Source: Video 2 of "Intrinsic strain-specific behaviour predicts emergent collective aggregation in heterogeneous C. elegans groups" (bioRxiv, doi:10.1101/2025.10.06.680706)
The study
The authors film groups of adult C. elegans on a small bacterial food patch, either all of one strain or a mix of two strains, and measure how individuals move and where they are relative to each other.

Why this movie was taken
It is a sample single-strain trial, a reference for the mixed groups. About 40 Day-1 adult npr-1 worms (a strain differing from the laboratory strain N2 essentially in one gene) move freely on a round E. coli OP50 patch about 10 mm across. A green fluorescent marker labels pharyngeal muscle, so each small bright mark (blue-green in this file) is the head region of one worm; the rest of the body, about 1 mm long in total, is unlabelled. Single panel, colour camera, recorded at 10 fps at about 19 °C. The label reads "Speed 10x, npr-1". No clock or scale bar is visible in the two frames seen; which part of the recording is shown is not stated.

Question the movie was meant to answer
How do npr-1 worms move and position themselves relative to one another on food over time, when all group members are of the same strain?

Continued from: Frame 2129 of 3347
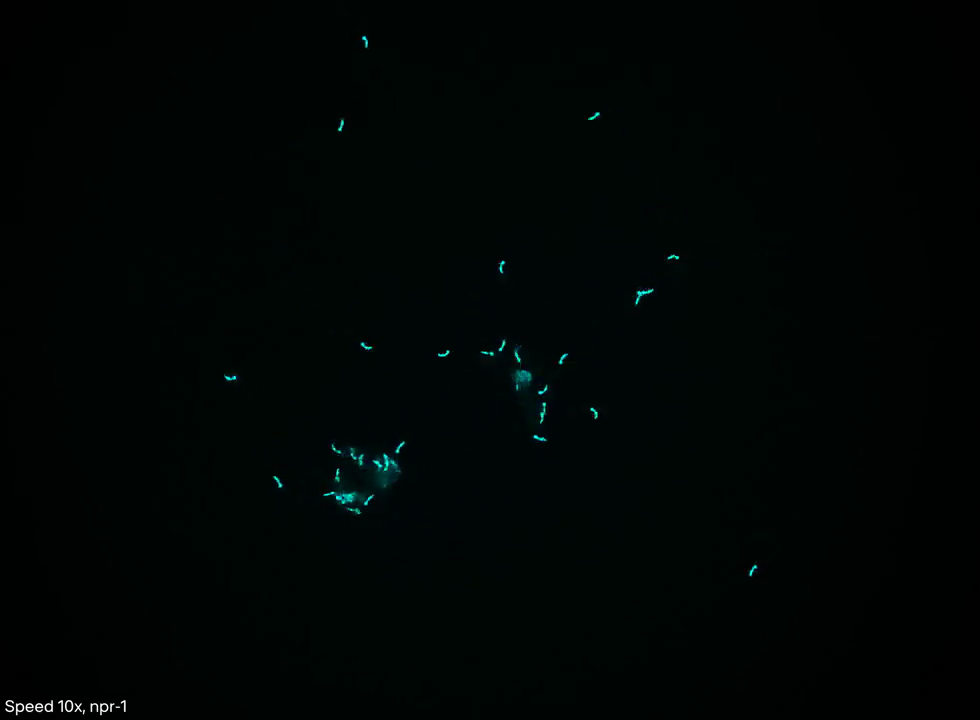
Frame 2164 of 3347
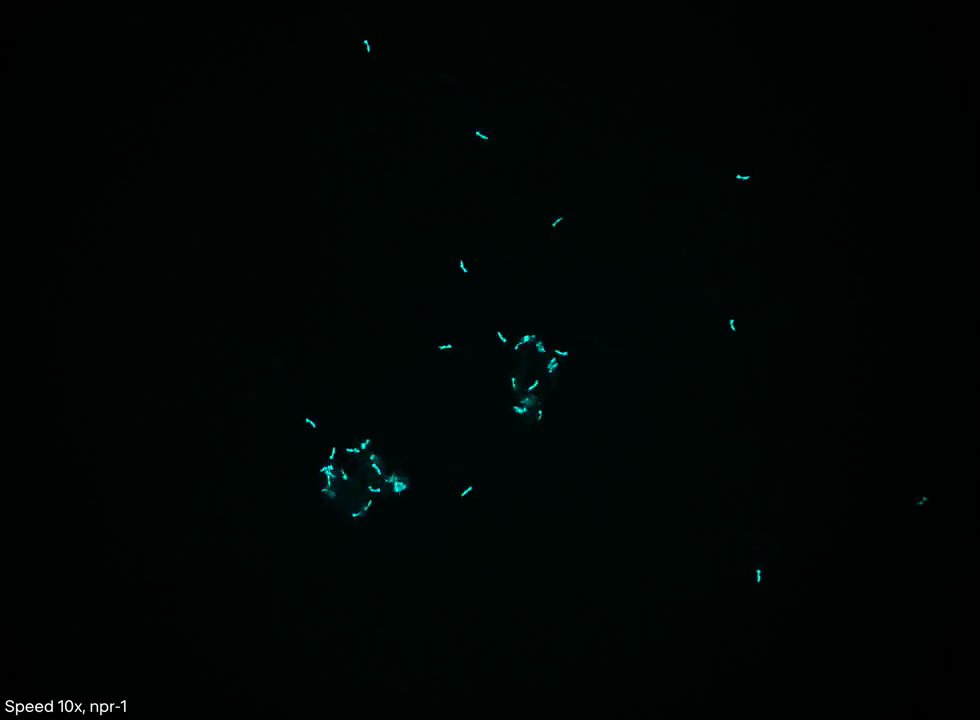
The npr-1 worms are rebuilding the central clump where it had just frayed. Its heads first spread out, a small knot gathered and loosened, and then nearby heads drew in, leaving about a dozen in a ring around a darker, faintly hazy middle. The blurred pharynx among them disappeared as a distinct patch, so worms also rearranged. Isolated heads fell only slightly, to about ten or eleven, which again points to recovery mainly from animals already nearby, probably through bodies still in contact. My view that the centre was losing its hold described a passing phase.

The flank clump kept its members while opening into a ring, with a dense knot of probably overlapping heads on the side toward the centre.

Elsewhere, pairs of roamers ran close together and parted. One roamer apparently passed the near-stationary upper head twice, within about a body length, then left. A single, barely moving neighbour is probably too weak a cue to retain a worm, though actual touch cannot be confirmed.

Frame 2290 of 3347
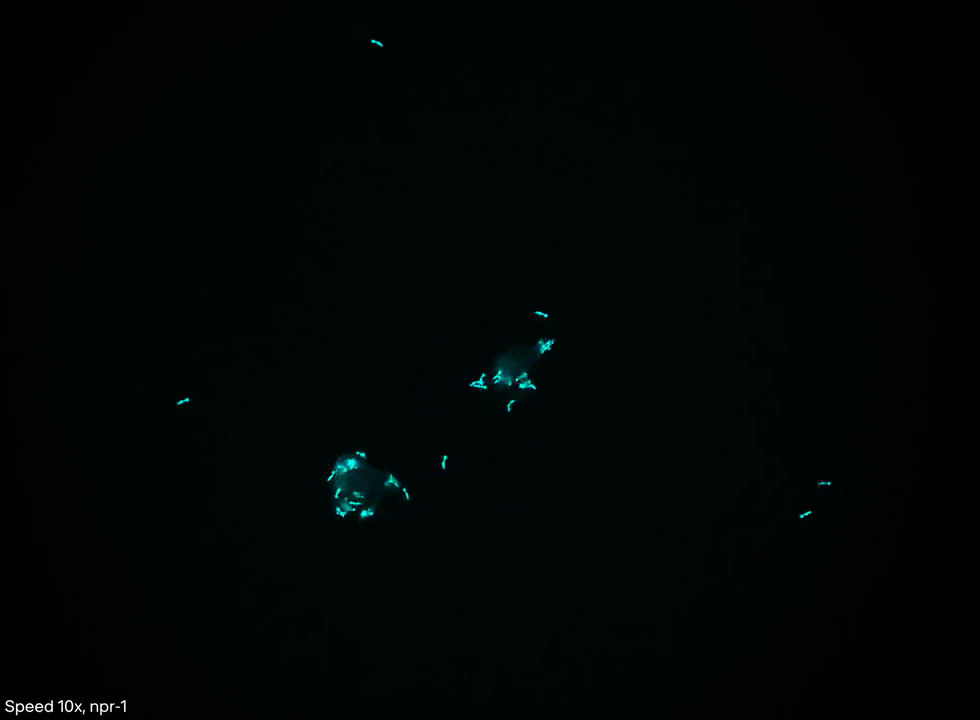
The npr-1 worms are now condensing by recruitment: both main clumps pack more tightly as roamers disappear from the area above them. Clearly isolated heads fell from about ten or eleven to five or six. Several approached the clumps' edges and could then no longer be told apart, including heads beside the flank clump, so they probably joined. This differs from recent recoveries, which drew mainly on worms already nearby.

The central clump first spread into a loose scatter of heads, then closed around a hazy middle while small bunches projected outward. Its middle now shows haze with few sharp pharynges, probably because heads lie beneath other bodies. The flank clump repeatedly packed and opened into foci, but stayed in place. Denser stacking should increase contact and local oxygen use, though neither is measured.

Far to the side, two heads remained within about half a body length, apparently the same pair, without attracting a third. Lasting pairs are therefore possible, but this one did not seed a clump. The upper head still mostly turns in place.

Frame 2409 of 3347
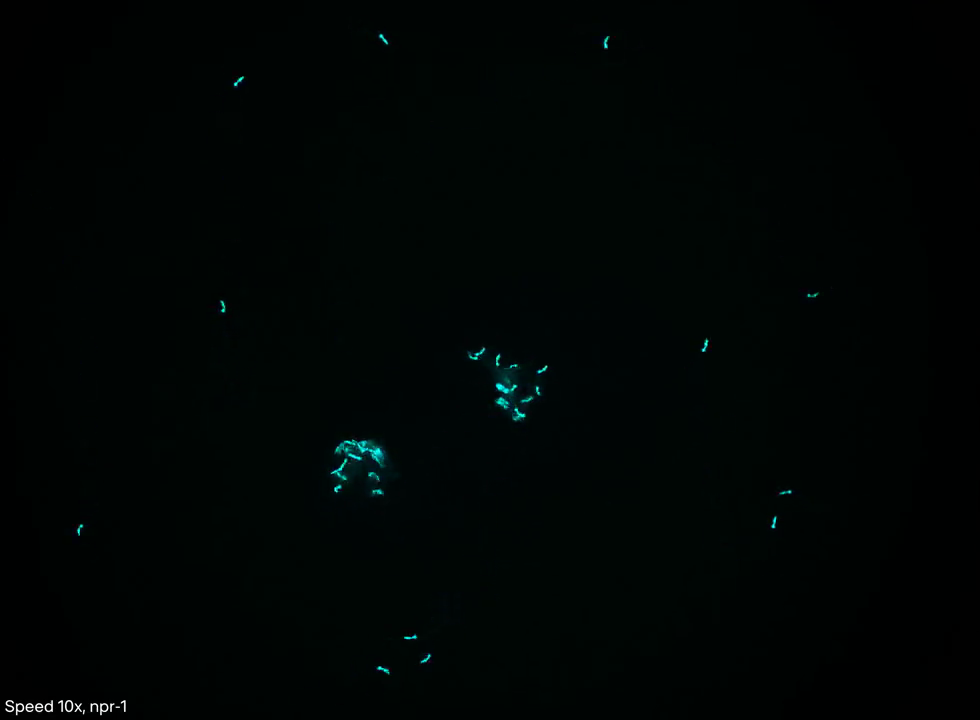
The npr-1 worms are leaking back into roaming one or a few at a time, while both main clumps survive. Clearly isolated heads rose gradually from five or six to about twelve, so the recruitment I described has reversed and tight stacking did not lock worms in. Each clump nevertheless kept roughly a dozen resolvable heads. The flank clump opened into a ring, packed around a hazy middle and reopened before bunching on one side. The central clump went from foci to column to ring and is now loose. Steady exits without collapse suggest a core held by contact, and perhaps a mild fall in oxygen, with looser members at its margin.

Most roamers now lie far out, in a rough ring around the clumps. They may be following the thicker patch border, but that border is invisible.

A third worm came close to the outlying pair and then left, while three others drew loosely together at the lower margin without knotting. Small encounters therefore still mostly fail to seed clumps. The upper head remains nearly stationary.

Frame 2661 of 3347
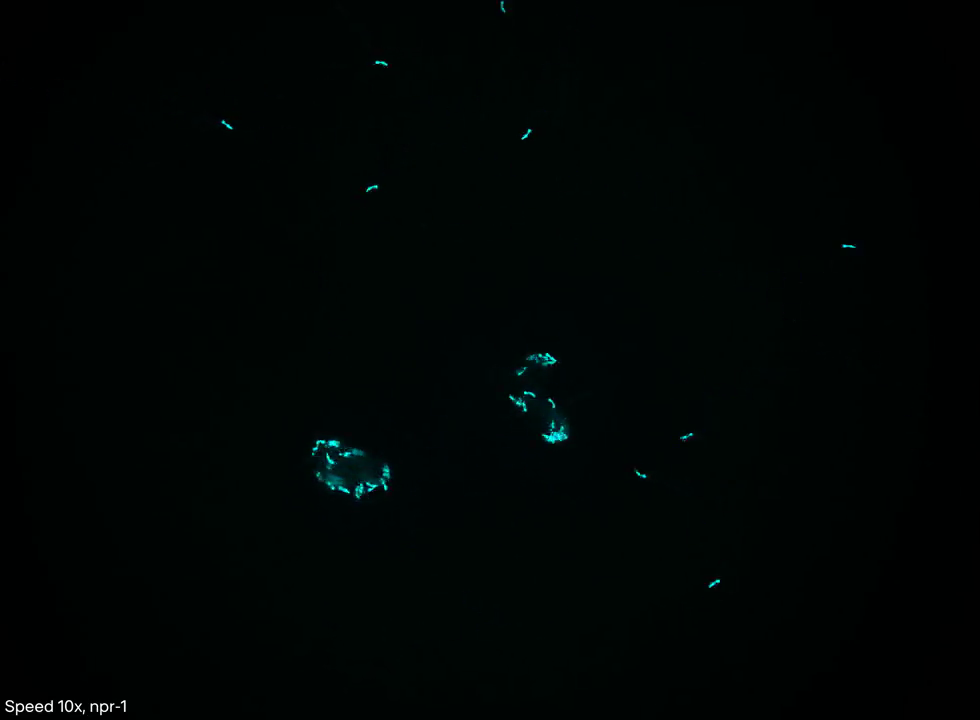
The npr-1 worms first kept leaking out, then were recaptured, chiefly by the flank clump. Clearly isolated heads rose from about twelve to roughly sixteen as both clumps loosened, then fell to about nine. Several stragglers stood between the clumps and just outside the flank one before becoming indistinguishable from it, so they probably rejoined. That clump now forms an oval ring of heads around a hazy middle. Bodies probably overlap there while heads feed or probe outward, so a core held by contact, and perhaps low oxygen, remains plausible.

The central clump split into two foci, regathered, and has now stretched into a curved string with bunched heads at both ends. Earlier stretches like this were often reversible, so it need not be failing.

The outlying pair separated and the lower trio never knotted, so pairs last only briefly. Roamers also crossed the inner area and now lie mostly above the clumps, weakening my border-following suggestion. The upper worm has drifted inward only slightly.

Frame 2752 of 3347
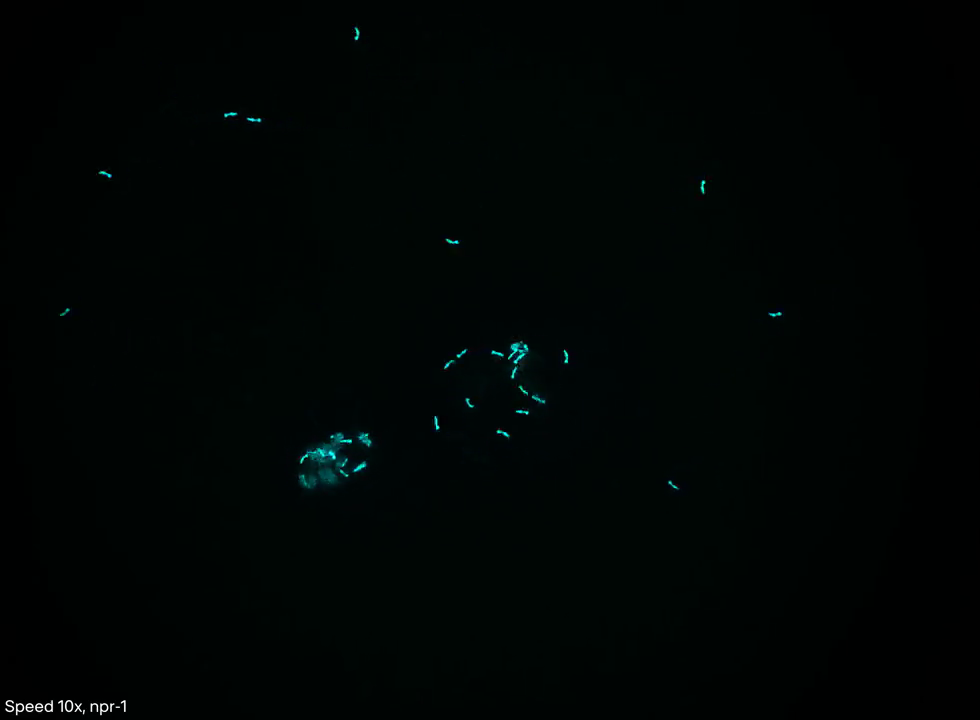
The npr-1 worms are diverging between sites again: the central clump is coming apart while the flank clump stacks more tightly. The central string first separated into two foci joined by faint haze, then shortened into a column with a bunch of heads at one end. It then opened steadily, and now about a dozen heads spread over more than a body length around one small knot. The haze between them has nearly gone, so fewer bodies probably overlap there. Contact and any shared low-oxygen pocket should be weaker, although earlier openings this wide recovered.

The flank ring collapsed into a mound of blurred pharynges, probably worms under others' bodies. Well-isolated heads still number about nine, so central worms have mostly spread locally rather than joined the roamers.

Roamers came close to the slow upper worm, which then shifted more than before but stayed in its neighbourhood. A second slow worm now holds a place nearer the flank, about two body lengths away; three heads briefly lined up beside it before one left. Even a third animal did not seed a clump, so retention probably needs overlapping bodies, not just nearby heads.

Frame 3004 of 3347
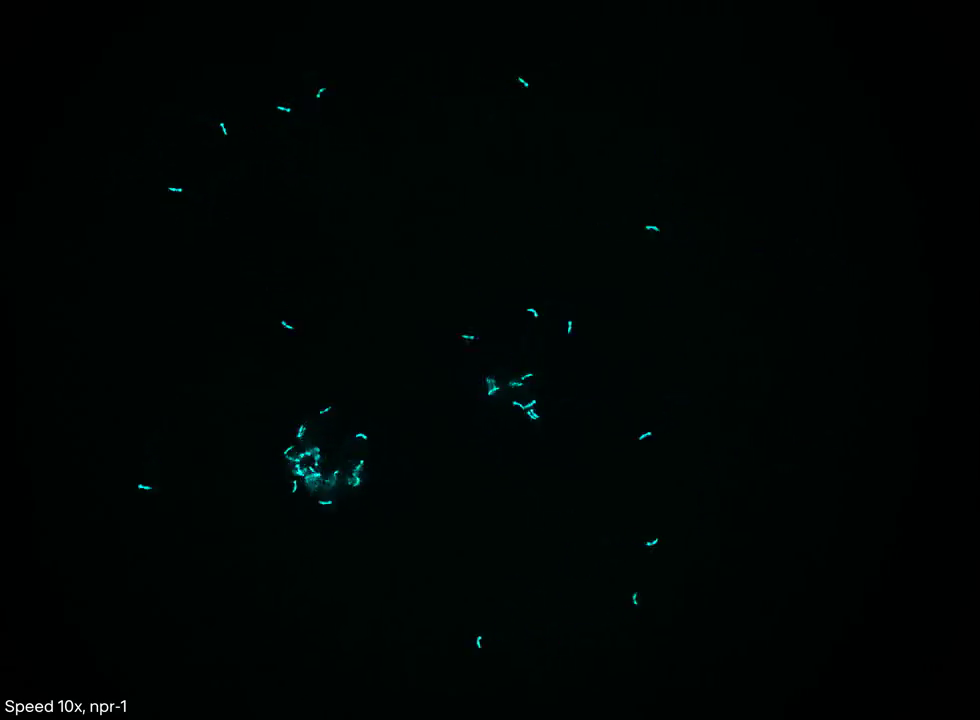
The npr-1 group is tilting toward the flank clump, while the central one survives in smaller form. The central scatter drew into two foci, strung out behind a knot, then closed into a compact ring. That ring has just reopened, leaving about eight heads in small bunches with three stragglers nearby, so my "coming apart" was really shrinkage with repeated regathering.

The flank clump lengthened, opened around a hazy middle, packed into a ring and loosened again, keeping at least fifteen heads. Lone heads appeared between the clumps and beside the flank one, so some central worms probably transferred, though others may have joined the roamers: well-isolated heads rose from about nine to twelve. The larger pile probably offers more body contact, and perhaps slightly lower oxygen, making retention easier.

The worm that had long stayed near the top left its place early on, so long immobility is again reversible. Near the other slow worm, three to five heads repeatedly lingered or passed without knotting. A shared attraction, perhaps thicker food, could bring them there without holding them together.

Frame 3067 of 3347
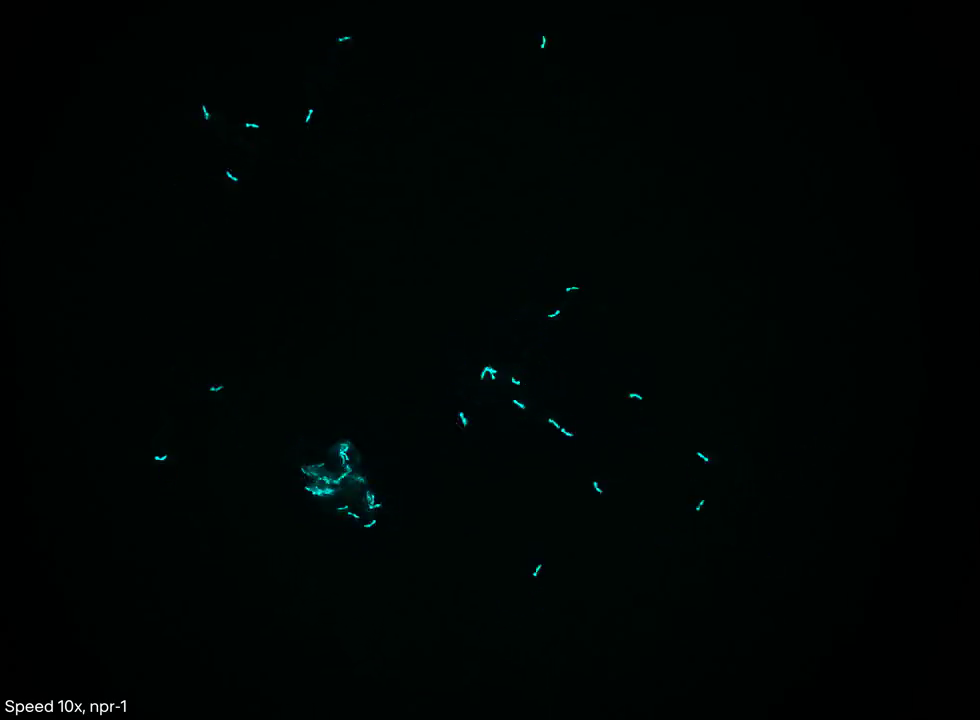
The central *npr-1* clump is now unravelling, while the flank clump repacks and holds. The central bunches first stood as two foci with faint haze between them. They then opened into a loose scatter that never re-closed, leaving a tiny knot of two or three heads and a trailing string of single heads. The haze has gone, so few bodies probably still overlap there. With contact lost, and any low-oxygen pocket presumably fading, little would hold the rest, though this site has recovered before.

Around the middle of the interval, a head between the clumps was followed by one beside the flank clump, which then merged into it, probably the clearest transfer so far. Other leavers moved outward, and well-isolated heads rose from about twelve to fifteen. The flank clump elongated toward one side, then shortened into a hazy mound of probably stacked worms, apparently without large losses.

In the upper group, four or five heads kept passing and regrouping loosely near a barely moving one, still without knotting. That fits attraction to a place more than retention by touch.

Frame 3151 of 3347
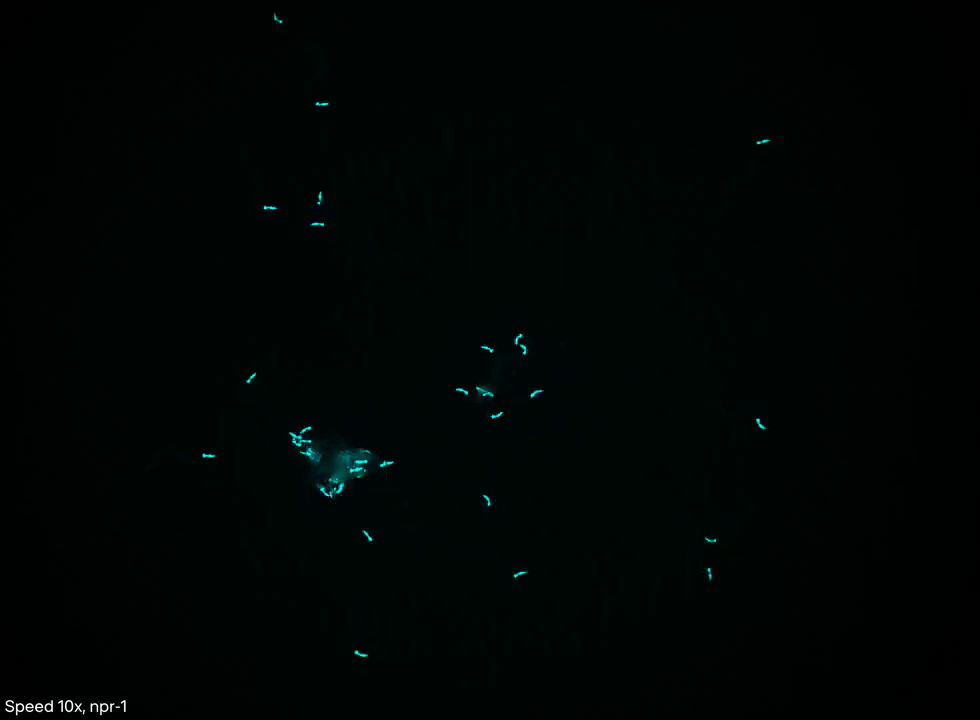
The central *npr-1* worms are regathering weakly, while the flank clump keeps its core and pushes heads outward. In the centre, small knots of three or four heads formed and opened into strings and an arc more than once. About seven or eight heads now ring a faintly hazy middle with one blurred pharynx, so a few bodies probably overlap again. My view that little would hold these worms was too strong, but this thin ring may not last.

The flank clump alternated between ring and packed mound, and its heads now sit in three bunches around a strong haze. Bodies probably stay stacked in the middle, where contact and perhaps low oxygen retain them, while heads reach outward. Two heads beside it early on were soon gone from its edge, and about fifteen still roam, so exchange continues without net recruitment.

The upper worms briefly met as a trio, strung out, and three have now regrouped about a body length further inward. That weakens my idea that they are drawn to one fixed place.

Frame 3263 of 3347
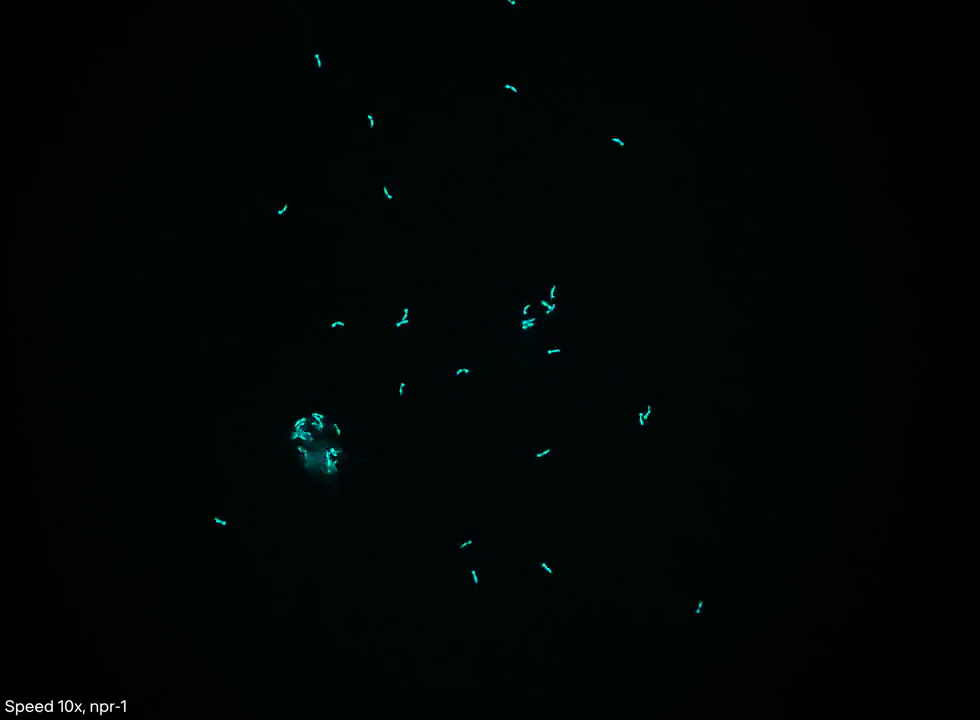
The npr-1 worms are leaking from the flank clump into roaming, while the thin central group survives by rearranging and shifting. Heads outside the clumps rose from about 15 to roughly 20, several now standing between the two sites. The flank clump packed, opened into a ring of foci, then packed again as single heads appeared just below it. A small bunch briefly stood apart before a smaller, compact ring closed around a hazy middle. About a dozen heads are resolved there, so it probably lost its outer members, although stacking hides some. Its remaining core still fits retention by contact and perhaps low oxygen.

The central ring outlasted my doubt: it split, formed a column, parted into two foci joined by faint haze, then regathered as a knot of about six heads most of a body length away. That drift suggests this group is held by its own bodies more than by a fixed food spot.

The upper worms gathered loosely near the top, then strung out without knotting. Two close pairs elsewhere have not recruited others.

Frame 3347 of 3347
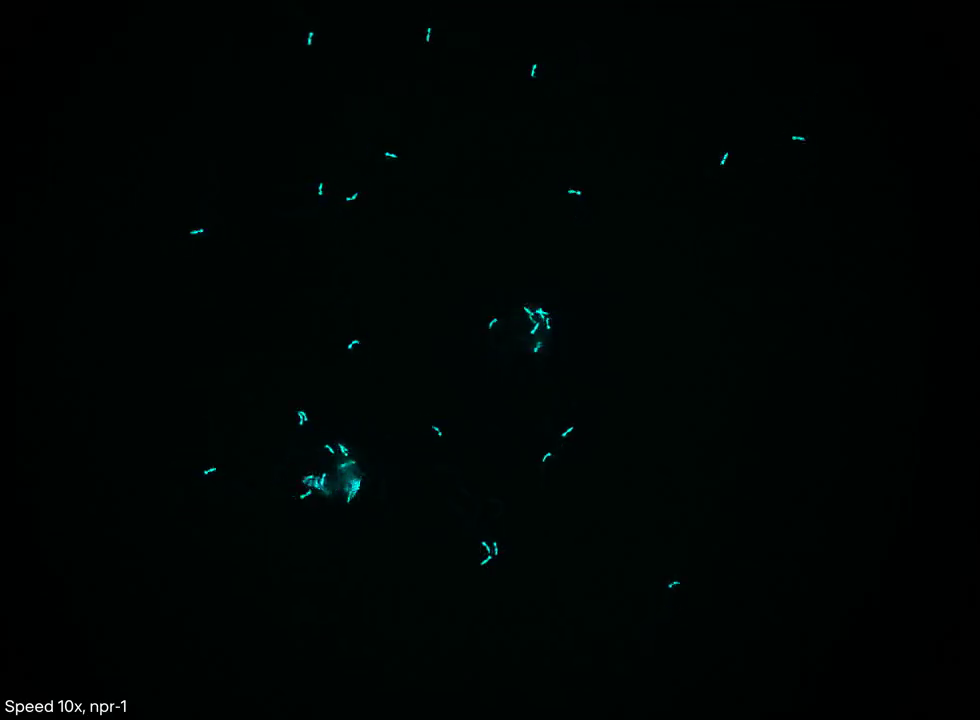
The npr-1 worms end in turnover, with roughly half still roaming and two clumps surviving. The flank clump stretched into two foci, opened into a wide ring that left stragglers around it, then drew into bunches around a strongly hazy middle, where bodies probably overlap. About 20 heads remain outside, so the leak I described has stopped growing but has not reversed.

The central group briefly split, then packed into a tight knot. About seven heads now surround faint haze, so even a small remnant can hold together, probably through contact.

The two close pairs parted, but elsewhere a pair lingered at the lower margin and became a trio. It could be a new seed, though earlier trios failed. Upper worms spread widely without knotting.

Overall, these worms show no fixed spacing: clumps persist while heads rearrange and worms apparently come and go. That fits restless crawling opposed by local retention. Contact and low oxygen remain plausible causes, but this movie measures neither and has no N2 comparison.

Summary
The group behaves as restless crawlers repeatedly caught and released by local clumps. From other work, weak NPR-1 signalling leaves oxygen and RMG-linked circuits highly responsive (PMC4440410), and npr-1 worms slow and reverse more among neighbours (PMC6522220). Contact and a mild fall in oxygen could hold worms in the piles, but neither was measured; deep oxygen depletion inside clumps and a need for pheromone look unlikely (PMC6522220).

Times are frame numbers, because the real interval is not stated. Roaming heads typically moved about half a body length per six frames. If playback is 30 frames per second at 10x, the file spans about 19 minutes and that pace is about 0.25 mm/s, plausible for npr-1. At frame 1 heads were mostly dispersed. By frames 309–526 they had condensed into clumps, and an early flank clump dissolved by 526. Clumping was strongest twice, near frames 1070 and 2260–2300, with only about three to five heads outside groups. Between them all sites lost members, leaving nearly twenty heads isolated at frame 1737, before two main sites regathered by 1835–1947. Leakage and recapture then alternated. The central clump frayed and regathered between frames 2752 and 3263, while the flank clump kept more worms. At frame 3347 both survived, with about twenty heads outside.

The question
The movie answers this partly. In a single-strain group, npr-1 worms keep no fixed spacing. They alternate between roaming and dense, long-lived clumps whose members rearrange and apparently exchange. Frames 1 and 1079 show dispersed and gathered extremes, 1737 and 2290 dispersal and recruitment, and 2752 and 3347 clumps coexisting with roamers. Over the whole file, typically about 70% of heads sit in groups of five or more. In the authors' N2 trial (Supplementary Video 1) such groups almost never form. Clumps also form away from the outermost roamers, so gathering is not confined to the edge of the occupied area.

The movie cannot give individual histories inside piles, or show body contact, oxygen or the patch border. With one trial per strain compared here and no mixed group, the contrast with N2 is clear but its cause, and any effect of group composition, are not shown.

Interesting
1. Heads often ring a hazy middle (frames 2129, 2661, 3151). Bodies may overlap centrally while heads feed or sample oxygen at the rim. The arrangement is fairly clear, its cause uncertain. Label bodies and pharynges separately, measure pumping, and map oxygen with a sensor film.

2. Close heads often fail to seed a clump, yet small remnants regather (frames 2164, 2752, 3263). Overlapping bodies may be needed, making retention depend on existing contact. I am moderately confident of the pattern but not the mechanism; the central remnant's shift argues against a purely fixed food cue. Track whole bodies, relate leaving rates to contact number, and repeat with touch-defective mutants and at controlled oxygen levels.

3. Single worms sometimes stop for long periods while others roam. One stayed at the upper flank over about frames 1330–1850, another near the top over about 1860–2750, and a third near the flank from about 2620 to beyond 3000, each shifting only a few hundredths of a body length per six frames. The first two later crawled away, so this looks like a reversible dwelling state, known in *C. elegans* (PMC2762077), rather than poor health. All three sat near the rim of the occupied area, so thicker food is possible. The stops are secure, the cause is not; the third could be the first worm returning. Track marked individuals alone and in groups on uniform lawns.

